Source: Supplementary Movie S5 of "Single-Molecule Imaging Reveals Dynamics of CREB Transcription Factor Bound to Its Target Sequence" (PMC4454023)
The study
The authors use single-molecule fluorescence imaging to follow individual molecules of CREB (cAMP response element-binding protein), first on glass coated with DNA and then in nuclei of living mouse neuroblastoma Neuro2a cells.

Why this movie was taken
It is the living-cell part of the work. Neuro2a cells were transfected with HaloTag-CREB (wild-type human CREB1) and sparsely labelled with a low dose (0.1 nM, 15 min) of the red dye ligand TMR, so that individual molecules can be seen. The single greyscale panel shows TMR fluorescence (561 nm excitation) in the nucleus of a living cell; bright spots are TMR-CREB. Illumination is by a highly inclined thin light sheet (HILO) through a 100x objective, at 37 °C. Live images were acquired at 10 frames per second and the movie is said to play in real time; the file contains repeated frames. No clock or scale bar is visible in the frames supplied.

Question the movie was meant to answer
How do individual CREB spots behave over time in the living nucleus, and where in it are they seen?

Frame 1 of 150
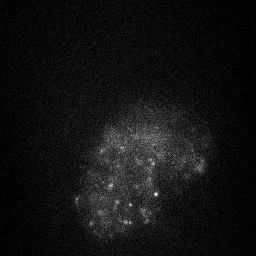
CREB is a bZIP transcription factor: it dimerises through its leucine zipper and grips cAMP response elements (CRE) in DNA with its basic region. From other work, kinases such as PKA phosphorylate it at Ser133, which recruits the coactivator CBP and drives genes for neuronal survival and plasticity. To find its sites, a CREB molecule must diffuse through chromatin, probably touching much non-specific DNA on the way. The experiment asks how long individual molecules stay put, and whether binding is scattered or favours certain places. Only a small fraction of HaloTag-CREB carries TMR, so most CREB here, including the cell's own, is unseen.

In this first frame, CREB is already in the nucleus in what look like two states. About a dozen compact spots, one clearly brightest, are molecules held nearly still during the exposure, most likely on chromatin. The haze between them probably combines CREB diffusing too fast to form a spot with out-of-focus molecules. The distinct spots lie mostly in one half of the nucleus, though the tilted light sheet may favour that part. Darker patches could be nucleoli or chromatin poor in CREB. A single frame cannot give residence times, nor say whether the brightest spot holds one TMR or several.

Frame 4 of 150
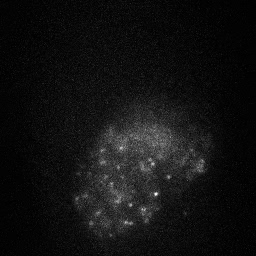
CREB is splitting into molecules that hold their place and others that come and go within a few exposures. The brightest spot, its dimmer neighbour and the two close pairs stay put through this interval, which spans only about two 0.1 s acquisitions because some frames are repeats. In other nuclei, a freely diffusing factor typically travels a micrometre or so in that time and blurs out, so these molecules are probably anchored to chromatin, though not necessarily at CREs.

Elsewhere the population is already changing. A compact spot has appeared at the border of the dark patch beside the brightest molecule, where at most a faint smear preceded it: probably a CREB molecule slowing to bind, or one entering the light sheet. A spot near the middle of the spotted half has faded, by release, movement out of focus or TMR blinking or bleaching. The haze persists, consistent with a mobile pool. The interval gives only a minimum stay for the steady spots.

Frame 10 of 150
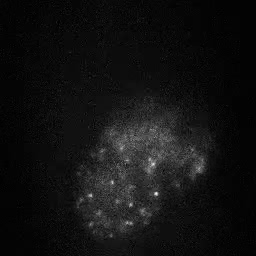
CREB's bound population is turning over within tenths of a second while a few molecules stay anchored. The spot that had appeared at the border of the dark patch is gone by the next new acquisition, so it was visible for only about 0.1 s. That would suit a brief non-specific touch on DNA, although a CREB molecule crossing the light sheet or a TMR blink would look the same. A spot in the middle of the nucleus also vanishes, and one of the close pairs blurs into a patch.

Meanwhile a spot near the nuclear edge sharpens from a faint smear, probably a CREB molecule slowing onto chromatin or coming into focus, and another in the spotted half becomes more distinct. The brightest spot, its dimmer neighbour and the lowest pair hold their places, now for roughly 0.4 s since the start. They outlast the transient spots, which suggests more stable binding, but the sequence bound cannot be read from this.

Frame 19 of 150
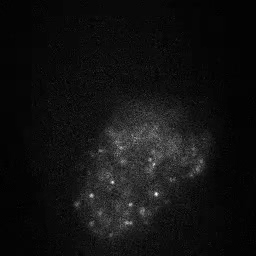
CREB's anchored molecules are outlasting a changing background of mobile or briefly held ones. Over about three new acquisitions, the brightest spot, its dimmer neighbour, the lowest close pair and two spots toward the opposite nuclear edge stay at the same sites, so the minimum stay of those seen from the start is now roughly 0.7 s. Such confinement fits stable binding to chromatin, which itself barely moves on this timescale.

Around them, CREB signal keeps redistributing. A faint spot between the steady ones dissolves into haze, while a smear at the nuclear edge condenses into a compact spot, probably a molecule slowing or entering focus. Near the dark patch, a spot sharpens, weakens, then gives way to a faint smear slightly displaced from it; that could be one molecule releasing and moving, or two unrelated ones. A broad patch at the far edge also thins into small puncta, suggesting several overlapping molecules, some since departed, defocused or bleached.

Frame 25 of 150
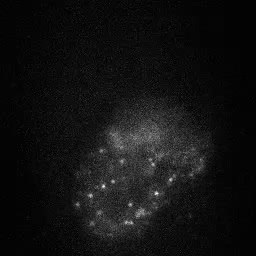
CREB is gaining new held molecules at two places while its long-lived ones stay put, so binding and loss are running side by side. Beside the dark patch, the faint smear condenses into a compact spot that persists through the next new acquisition, as expected if a mobile CREB molecule was captured by chromatin, though entry into focus would look similar. Between two steady spots on the opposite side, another spot emerges dimly and then brightens in place, while its inner neighbour dims without moving. Both remain visible together, so this is not one molecule hopping across; the dimming may reflect a small focus change, TMR fluctuation, or loss of one of several overlapping molecules.

The brightest spot, its dimmer neighbour and the lowest pair still hold their sites, extending their minimum stay to about 0.9 s. Near that pair, a blurred patch broadens, probably from overlapping or locally moving CREB molecules rather than a single stable binder.

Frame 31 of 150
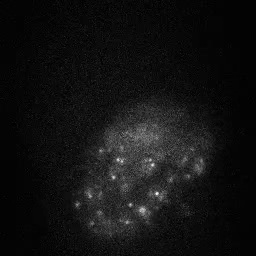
CREB is turning over at several sites while its most stable molecules hold on. The spot that had just brightened between the steady ones is lost within one new acquisition. Its inner neighbour recovers brightness, then reappears slightly displaced, perhaps through local chromatin motion or replacement by another molecule. The compact spot beside the dark patch fades to a smear after a few tenths of a second, fitting a short-lived binding event, although defocus or TMR loss could also end it.

Near the lowest pair, the blurred patch condenses into a very bright spot that briefly matches the brightest one, then dims and broadens. Several CREB molecules probably came together there briefly, or one slowed among mobile neighbours. A second spot also joins a steady one higher in the nucleus.

The long-held brightest spot and its dimmer neighbour remain, now for about 1.1 s; the lowest pair is down to one clear spot, so its two members did not share the same visible lifetime.

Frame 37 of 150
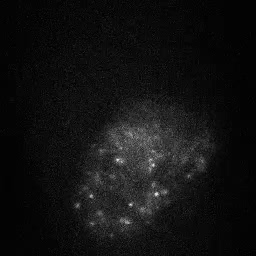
CREB keeps releasing and capturing molecules around a set of sites that hold steady. The very bright spot near the lowest pair collapses into a broad, dim patch within one new acquisition, so its gathering of molecules was brief, whether they dispersed, defocused or lost TMR signal. A spot in the middle of the spotted half also disappears at that step. Toward the nuclear edge, a patch resolves back into the compact spot held there for about 1 s, probably because a passing CREB molecule that had overlapped a bound one moved on.

The lowest pair shows a faint second member again, but on the other side of the molecule that stayed. The lost partner's own site remains without a clear spot, so a blink of that partner does not explain the new signal; another CREB molecule probably bound or came into focus close by. New signal also appears beside the long-lived bright spot and next to the upper pair. The long-lived bright spot and its dimmer neighbour remain, now for about 1.3 s.

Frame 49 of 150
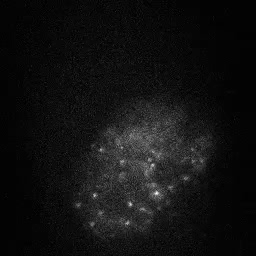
CREB's binding sites are now differing in how long they hold signal. A molecule in the lower middle of the nucleus stays compact and in place through about four new acquisitions, and the brightest spot keeps its site too. Partway through, a second CREB signal appears touching the brightest spot and is no longer separate by the end, leaving one peak with a diffuse halo. That looks like a brief capture beside an occupied site, or a molecule passing it.

Other sites are losing signal. In the upper interior, the brighter member of the close pair formed about half a second earlier fades to a smear within one acquisition, while its partner keeps its own site and brightness. The lowest pair is down to one again, through release, defocus, or TMR blinking or bleaching. Near the nuclear edge, a compact spot blurs for one acquisition, then reappears slightly displaced: replacement by another CREB or a short hop fits better than slow chromatin drift. The opposite half remains mostly haze, so distinct spots are still unevenly distributed.

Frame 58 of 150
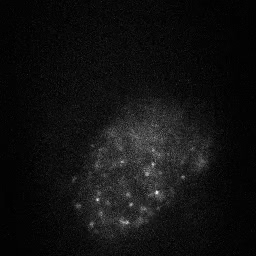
CREB is being lost from two sites it had occupied since the start, while brief captures come and go elsewhere. The smaller member of the upper close pair disappears in one step after about 2 s, and its partner stays; an upper spot nearer the nuclear edge is also lost after about 1.9 s. Such abrupt losses fit release or TMR bleaching. Just below the upper pair, a faint smear condenses into a bright compact spot, spreads into a patch by the next acquisition, then shrinks back to a small spot, probably a CREB molecule held loosely among moving neighbours. The lowest site again resolves into two members.

On the opposite side, a single spot gives way to a close pair; the upper member then fades while the lower holds for about three acquisitions and brightens. A molecule also appears beside the steady lower-middle one and blurs within about 0.1 s, so neighbours can differ greatly in visible lifetime.

A pair at the far edge merges into haze. The brightest site has now held signal for about 2 s, although unresolved replacement of one molecule by another cannot be excluded.

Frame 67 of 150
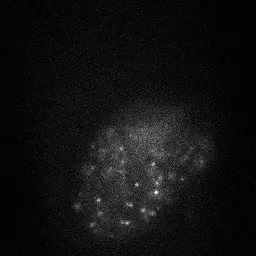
CREB keeps loading onto chromatin, including beside an already occupied site. A second molecule appears faintly next to the brightest one, sharpens over about three new acquisitions and stays, and by the end a third signal lies just beyond it. The brightest site itself has now held signal for about 2.3 s. Clustered CREs or locally accessible chromatin could explain neighbouring captures, but so could chance in a nucleus this crowded with spots, and the movie does not show the DNA.

In the interior, a faint CREB spot brightens in place over about 0.2 s, as expected of a molecule slowing and binding or entering focus. Nearer the lower edge, a dim patch swells into a bright, broad one, then resolves into a compact spot with a weaker neighbour, suggesting several molecules of which one became well held.

The steady lower-middle molecule dims by about a fifth as a weaker signal appears against it, giving an elongated shape; it keeps its site. A long-held upper spot dims without disappearing, while another above it, faint but present since the start, brightens. The lowest site's second member weakens and recovers, so TMR blinking or rapid rebinding there remains plausible.

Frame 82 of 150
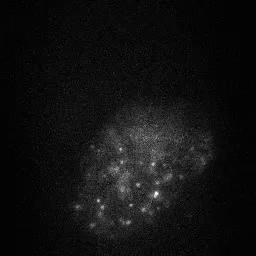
CREB is now showing an intermediate behaviour between firm anchoring and free diffusion, in the nuclear interior. Over about 0.3 s, weak signal there condenses into bright spots, including a short elongated cluster, then spreads into a streak and ends as a broad patch with a brighter core. Molecules diffusing freely would blur into the haze, so several CREB molecules are probably moving slowly or binding repeatedly within this region, although molecules drifting through the light sheet could contribute.

Around it, the interior molecule that had brightened stays compact through all five new acquisitions, so its capture was not a brief touch. The brightest site, now held for about 2.8 s, elongates briefly and later shows a second, touching peak, while the neighbour captured earlier stays with little loss of signal. A spot also appears beside a steady molecule toward the lower edge and persists into the next acquisition. Molecules lying close together thus keep their places for very different times.

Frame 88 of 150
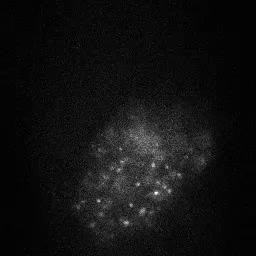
CREB's loosely held cluster is dispersing while other molecules are captured near the brightest site, so signal redistributes within about 0.2 s. The broad patch in the interior loses its bright core, then thins into haze over two new acquisitions. This supports slow movement or repeated brief binding there rather than one anchored molecule, although defocus could contribute.

On the brightest molecule's other side, a diffuse elongated patch dissolves first. One acquisition later, two compact spots lie in a short row with a fainter, pre-existing one, and others sharpen farther out. Several CREB molecules probably bound or came into focus there almost together; a small shift of the light sheet relative to that part of the nucleus could also reveal several at once.

The brightest site loses its touching partner but persists, now for about 3 s, and the interior and lower-middle molecules also hold. The recent arrival beside a steady molecule toward the lower edge is gone, whereas that neighbour stays: adjacent CREB molecules still differ in visible lifetime.

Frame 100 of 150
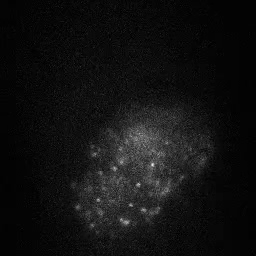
CREB has now lost its brightest signal, at a site occupied from the start. That spot stays strong for one new acquisition, drops to about half in the next, and is gone about 0.1 s later, after a little over 3 s. A steep fall fits release from chromatin or TMR bleaching better than gradual defocus. The half-bright remnant matches an ordinary steady spot, so a second labelled molecule may have been there; a single molecule lost partway through one exposure would look the same. Bleaching would make this a minimum stay.

Its neighbours weaken too: the outer member of the short row brightens, lasts into the next acquisition, then fades, leaving a diffuse patch, while the molecule captured beside the brightest site is still there but dim.

Several less bright molecules held from the start outlast it: the lower-middle one, one member of the upper pair and one of the lowest pair keep their sites. The interior molecule also holds, the broad patch toward the lower edge gives way to a compact spot that persists, and the lowest site again resolves into two. Near the opposite edge, one new spot sharpens and dims within about 0.1 s, while another appears and lasts.

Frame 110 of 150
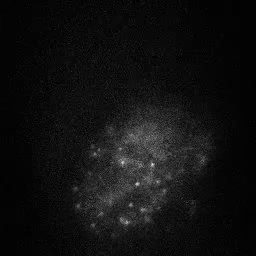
CREB is rearranging around a stable core: several molecules hold their sites while neighbouring signal is lost, gathered or spread within about 0.3 s. Two compact spots toward the nuclear edge vanish within one new acquisition, whereas a long-held signal beside them stays and brightens, first with a halo and then as a sharper peak. Its site was occupied beforehand, so a simple hop does not explain this; the resident molecule probably became better held or another bound nearby, though a small focus shift could also sharpen it.

Lower in the nucleus, an elongated patch appears where haze lay before, then broadens into a diffuse band as adjacent spots dissolve. One of these had been held for about 1.7 s before its loss within a single acquisition. The band repeats the intermediate behaviour seen earlier, consistent with slowly moving or briefly rebinding CREB, with out-of-focus molecules possibly contributing.

The interior molecule, the lower-middle one and the lowest pair persist. Anchoring therefore continues elsewhere after the brightest signal disappeared.

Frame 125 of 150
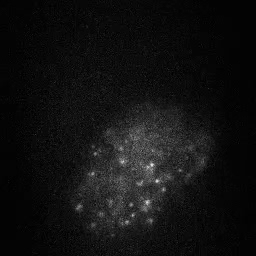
CREB loses a long-anchored molecule here, while an equally bright one stays only briefly, so brightness does not predict how long a molecule is held. The interior molecule captured about 2 s earlier stays compact and bright, dims over the last two of five new acquisitions, and ends as a faint elongated patch, through release, defocus or TMR loss. As it dims, an equally bright spot appears nearby but is gone by the next acquisition, so its visible stay was only about 0.1 s.

In the last acquisition, CREB gathers at several places at once: a bright spot with a diffuse tail forms beside a dim lower signal, the molecule next to the former brightest site brightens sharply in place, and a partner appears against a steady one. New binding fits, though a slight focus shift could sharpen several together. At the lowest site the two members fuse into one bright patch, which elongates; the original member then remains, its partner is faint, and a new compact spot becomes held a short distance away. The steady molecule of the upper pair persists throughout.

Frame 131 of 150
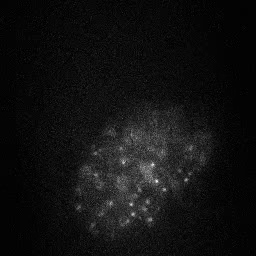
CREB is loosening from some chromatin sites while neighbouring molecules stay anchored, this time within two new acquisitions, or about 0.2 s. In the nuclear interior, the partner that had just appeared against a steady molecule spreads into a patch, then into a diffuse cloud reaching toward a second steady one. Both steady molecules keep their places, so focus loss alone is unlikely; the partner was probably released, with other mobile CREB adding to the cloud.

Lower down, the bright spot with a diffuse tail dims and resolves into two weak spots, suggesting that several labelled molecules briefly shared that region. A smear nearby sharpens into a compact spot that is gone by the next acquisition, another stay of only about 0.1 s.

Capture also continues: a faint patch in the lower nucleus condenses into a spot that lasts through both acquisitions, and a dim signal near the opposite edge brightens. The lowest pair weakens.

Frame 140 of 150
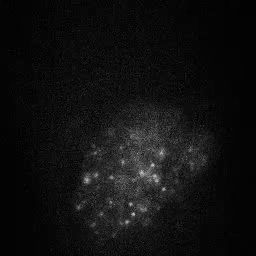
CREB in the interior cloud is changing from loosely held to compact again over three new acquisitions, about 0.3 s. The cloud first concentrates against one of the two steady molecules, then shifts toward the other, and finally gives way to a compact spot on its inner side and a second one touching the lower steady molecule. Both steady molecules keep their places. Several CREB molecules probably moved slowly or rebound within this region until some were held, although fresh arrivals could replace those that left.

Capture also runs at different speeds. Toward the upper interior, a dim patch brightens stepwise over about 0.2 s, whereas near the nuclear edge an earlier diffuse patch fades away before a bright spot appears within one acquisition beside a steady molecule. Another new spot lasts into the next acquisition.

Losses balance these gains: two molecules, one low in the nucleus and one near the opposite edge, fade over two acquisitions, and another spot is visible for only about 0.1 s. Release, defocus and TMR loss remain indistinguishable.

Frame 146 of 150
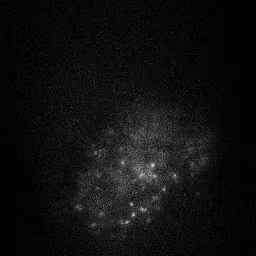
CREB is losing several held molecules together while others stay anchored, within two new acquisitions, or about 0.2 s. The longest-lived of these losses is at the lower edge of the interior cloud: of the touching pair there, the molecule held for about 2.7 s disappears within one acquisition, while the partner that arrived last remains. The bright spot that had just appeared near the nuclear edge is gone by the first new acquisition, and its formerly steady neighbour fades to a trace; the upper-interior patch that had brightened weakens and then disappears. A small focus change could contribute, but the sharp molecule on the cloud's upper side and the lowest pair remain, so loss across the whole nucleus is unlikely.

Within the cloud, the compact spot on its inner side spreads into a patch, then leaves weak peaks, so capture there was brief and CREB probably went back to slow movement or rebinding.

Gains follow a similar course: a faint smear toward the opposite edge condenses into a spot, while a lower patch broadens and then resolves into two close peaks, as expected of mobile CREB becoming held or returning to focus.

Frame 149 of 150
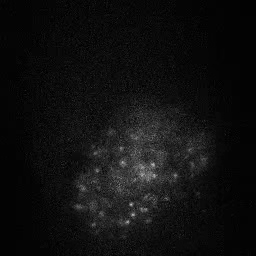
CREB ends the movie still exchanging between held and mobile states, with one new acquisition (about 0.1 s) enough to redistribute several molecules. A compact spot between the interior cloud and the lower cluster, held for about 1.3 s, is lost in one step, leaving only a weak smear slightly farther down, and a dim patch beside it spreads out; release into local movement fits, though defocus or TMR loss could do the same. In the cloud, weak peaks persist in a broader haze, as expected of CREB moving slowly or rebinding.

Meanwhile, spots sharpen from faint signal in the upper interior and toward the opposite edge, so capture is not confined to the most occupied regions. The molecule beside the cloud dims but keeps its site, and the lower cluster and its two close peaks remain.

Across the movie, visible stays range from about 0.1 s to the full 5 s: seven sites carry signal in every acquisition, and some others regain signal after losing it. That favours particular chromatin sites, but neither CRE occupancy nor transcription is shown.

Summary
CREB searches the nucleus by diffusing and repeatedly touching chromatin, and only slowed or bound TMR-CREB forms compact spots; faster molecules probably contribute to the haze. Over 5 s (51 acquisitions of 0.1 s) CREB exchanged continually between these states. Of about 110 clearly bright visits, roughly half were visible for 0.3 s or less, while others held for 1–3 s and then often vanished in one step. The brightest spot held from the start for a little over 3 s and was gone at frame 97.

It was not the longest held. Seven less bright sites carried signal in every acquisition, among them the lower-middle spot, one member of the lowest pair, one member of the upper pair (beside the later interior cloud) and one in the upper interior. Several kept nearly constant brightness, as expected of a single long-bound molecule, although unnoticed replacement cannot be excluded. From about 4.2 s an interior cloud spread, condensed and spread again, suggesting slow movement or rebinding. Transcription is not shown.

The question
Largely answered for visible behaviour. CREB spots show mixed stays: many appear and vanish within 0.1–0.3 s (frames 10, 122–125, 131), others last 1–3 s (frames 1–96 for the brightest; 64–122 for an interior spot), and seven sites hold for the whole movie. Bright spots lie mainly in one half of the nucleus, at scattered but discrete sites. Counting all spots, signal returned to a previously used site more often than its regional spread predicts (about 41% of arrivals against about 24–27%), which favours restricted locations; this excess was absent for the brighter spots alone, so dim flicker at occupied sites may contribute. New spots did not appear beside occupied sites more often than chance.

Nuclear signal fell by only about 12%, so bleaching probably ends few of the short stays; release, defocus, blinking and replacement remain hard to separate, and 5 s truncates the longest. In the paper's movies on DNA-coated glass, wild-type CREB on CRE often stayed for the full recording whereas the R301L mutant never exceeded about 1.4 s, so long stays in the nucleus may well be DNA binding. No DNA marker shows which sequence is occupied.

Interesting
First, some sites regain signal after emptying. A site beside the brightest spot was occupied around frames 34–43, empty for more than 1 s, then held from about frame 106 to 146. This could mean repeated capture at accessible chromatin or clustered CREs. Confidence is moderate for recurrence, low for the cause. Two-colour Halo labelling, with a DNA-binding-deficient CREB and fixed cells as controls, would separate rebinding from blinking.

Second, the interior cloud (frames 125–149) and an earlier streak elsewhere in the interior (frames 76–85) suggest locally confined, slow CREB, perhaps in coactivator-rich regions. Confidence is low, since defocused molecules could overlap there. Faster three-dimensional tracking alongside labelled CBP or RNA polymerase II would test this.

Third, the brightest spot was about 1.6 times as bright as ordinary steady spots and fell through a half-bright point before disappearing. Two labelled molecules, perhaps a CREB dimer, could have shared that site, although sparse labelling makes this unlikely for any one dimer and a single loss during one exposure would look the same. Confidence is low. Counting intensity steps across many spots, with wild-type and dimerisation-deficient CREB, would test it.

